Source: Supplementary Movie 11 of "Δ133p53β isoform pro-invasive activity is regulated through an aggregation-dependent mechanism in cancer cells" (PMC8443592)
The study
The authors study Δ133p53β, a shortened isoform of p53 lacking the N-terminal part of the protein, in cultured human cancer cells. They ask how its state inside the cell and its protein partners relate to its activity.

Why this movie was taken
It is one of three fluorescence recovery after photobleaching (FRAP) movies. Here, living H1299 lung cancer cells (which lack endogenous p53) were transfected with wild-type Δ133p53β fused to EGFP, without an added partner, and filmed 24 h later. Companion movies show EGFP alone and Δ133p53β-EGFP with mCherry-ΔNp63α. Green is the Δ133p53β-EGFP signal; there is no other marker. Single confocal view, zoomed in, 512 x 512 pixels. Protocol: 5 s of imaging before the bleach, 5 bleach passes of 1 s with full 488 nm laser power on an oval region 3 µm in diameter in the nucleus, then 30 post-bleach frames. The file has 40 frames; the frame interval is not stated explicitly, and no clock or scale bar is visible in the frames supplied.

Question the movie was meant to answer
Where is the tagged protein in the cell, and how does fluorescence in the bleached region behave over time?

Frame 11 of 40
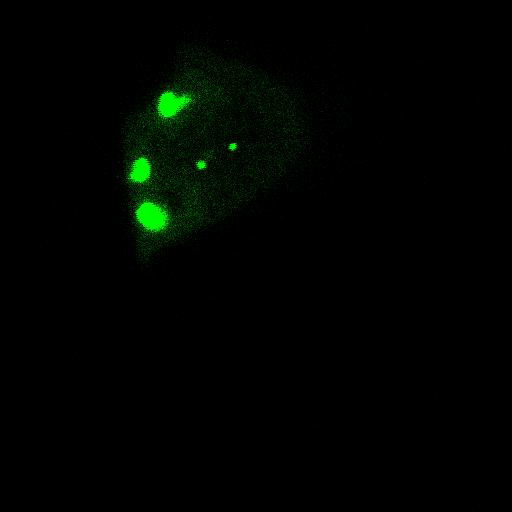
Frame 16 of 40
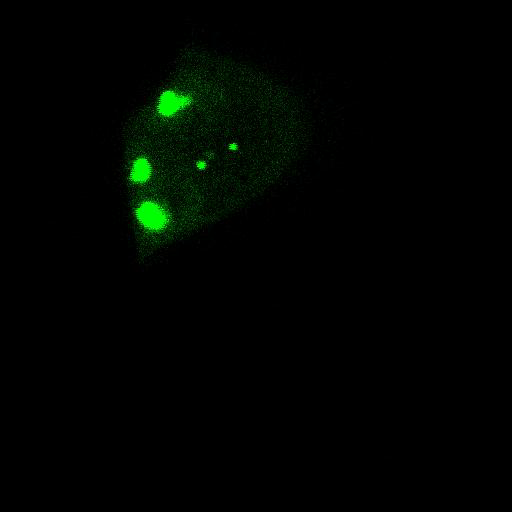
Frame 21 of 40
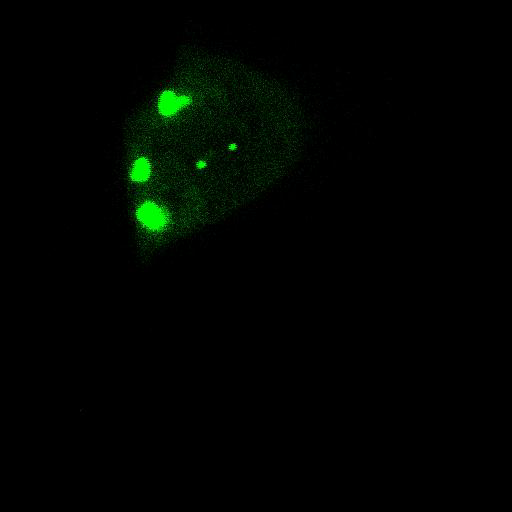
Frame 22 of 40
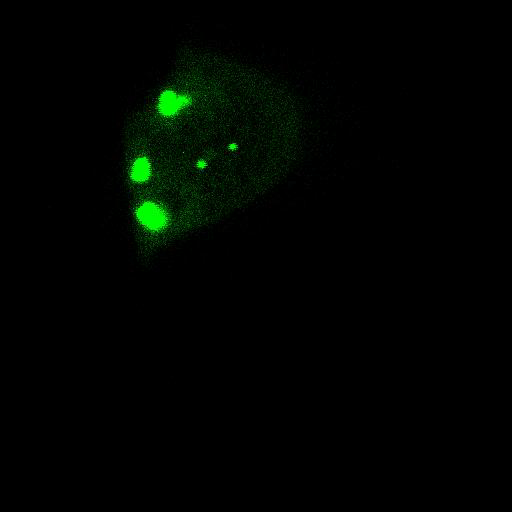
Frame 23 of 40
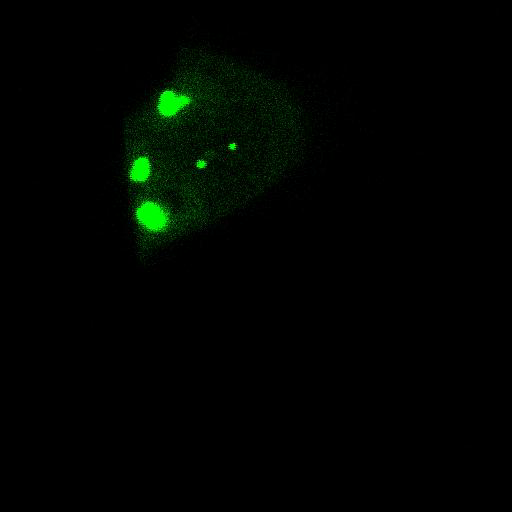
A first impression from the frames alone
The bleach exposes an abrupt step in a haze that looked nearly continuous before, which suggests two compartments. Seen: before the bleach the haze is fairly even across the labelled area. Afterwards the side with the large deposits stays fuller (about 85% of baseline) than the side with the small ones (about 64%), and the difference persists to the end. Known: freely mixing protein should even out such a step over seconds, whereas crossing the nuclear envelope is much slower. Inference: the small deposits may be nuclear and the large ones cytoplasmic, so the isoform may aggregate on both sides of the envelope. Glow from the large deposits exaggerates the contrast.

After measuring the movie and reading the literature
Bleaching reveals two haze zones, perhaps nucleus and cytoplasm
In one cell, bleaching a spot dimmed the faint p53-isoform haze by almost half on that side but by about a quarter on the side holding the big clumps, and much of that difference lasted 30 seconds, perhaps because the nuclear envelope lies between them.

This rests on one cell, with no nuclear marker and no bleach on the other side, so the border's identity is untested. The exchange test also came out against a simple two-box picture: the deposit side rose slightly instead of falling as the bleached side recovered.

What is seen is a lasting inequality. The haze on the bleached side falls to 0.49 of its starting level and recovers to 0.66; on the side with three large deposits, away from them, it falls to 0.73 and ends at 0.80. From the upper deposit towards the bleach, retention holds near 0.78, drops to 0.54 over about 20 pixels, then stays flat. This jump exceeds smooth-field simulations in 6 of 6 tracing thresholds, and 7 of 7 position-matched comparisons are higher on the deposit side.

'Abrupt' and 'continuous before' are too strong. The haze was already about a third brighter beyond the same arc, the middle and lower sectors are gradual, a straight step only modestly beats a gradient, and the matched difference shrinks from 0.115 to 0.078, vanishing in one pair.

The likeliest biology is a nuclear envelope between the sides, at about even odds. Retention inside the bleached side varies by about 0.07 in the first frame, against about 0.23 across the border. In Movie 12 nuclear haze stays below cytoplasmic haze to the end, with the change at the visible nuclear outline; in EGFP-only Movie 10 a cell-wide gradient largely flattens. Each is one cell, and Movie 12 carries a partner protein. The authors state that they bleached the nucleus.

The main rival is slow-exchanging protein packed around the large deposits. A simple version predicts more than half of the jump but underpredicts it in 5 of 6 thresholds and fits the map worse. It is not excluded and could coexist with an envelope. Optical glow is too weak to be the main cause.

The consequence drawn, aggregates on both sides of the envelope, is already printed in the paper and illustrated in Fig. 6d. Different bleaching kinetics of nucleus and cytoplasm are established (PMC3557157), and sister isoforms aggregate in both places (PMC12279375). The step is not reported or plotted in what I read; Fig. 6b follows only the bleached zone and Fig. 6e is too dim to judge it. This is a real but ordinary effect. Bleaching the deposit side with a nuclear marker would settle it.

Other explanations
1. Slow-exchanging or tiny-aggregate haze packed around the large deposits inside one compartment (0.3). For: retention rises with closeness to deposits; pre-bleach haze is brighter there; a simple static-excess model gives a jump of 0.07-0.09, more than half of what is seen. Against: it underpredicts the jump in 5 of 6 thresholds, fits the map worse, and 7 of 7 matched pairs still differ. Not excluded, and both could be true.
2. Diffusion gradient from the bleach, shaped by the cell edges (0.12). For: Movie 10 shows such a gradient; the lower sector is gradual; the difference partly fades. Against: jump exceeds the smooth simulations in 6 of 6; the shoulder mostly lasts.
3. Optical glow from saturated deposits as main cause (0.05). Glow outside the cell is 2.5 grey levels at 12-16 px and 0.9 at 20-30 px, while about 7-20 would be needed (inference). Black clipping may hide some, and values within about 8 px are inflated.
4. Scaling, splicing or focus as main cause (under 0.03). Large deposits stay at 1.01. Total signal rises about 11% after the bleach, similar to 9% in Movie 10; a small focus change is not ruled out.

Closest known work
Nearest, PMC8443592 (source; opened, passages): same protein and cells; aggregates in nucleus and cytoplasm by staining; does not use haze loss to separate compartments.
PMC3557157 (opened, passages): FLIP maps of eGFP show nucleus and cytoplasm losing signal at different rates, enough to segment the nucleus; same principle, different protein, repeated bleaching.
PMC12279375 (opened, passages): Δ133p53α and Δ160p53α aggregate in cytoplasm and nucleus of H1299; sister isoforms, fixed cells and fractionation.
PMC9269098, PMC5388937: seen in search only, not opened.
Left as new: only the haze step in this one live cell.

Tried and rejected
Pure radial gradient: rejected, sectors at equal radius differ. Pure deposit halo: insufficient, 7 of 7 matched pairs differ early. Smooth field, with or without pre-haze dependence: jump too small in 6 of 6 thresholds. Static excess haze: too small in 5 of 6. Straight-line step: only modestly better than a gradient. Loss on the left as the right recovers: not found. A continuous nuclear outline: not obtained. My earlier statement that the bleached side is uniform within a second was too strong: frame 11 still has a gradient of about 0.07. Distances stay in pixels because there is no scale bar.

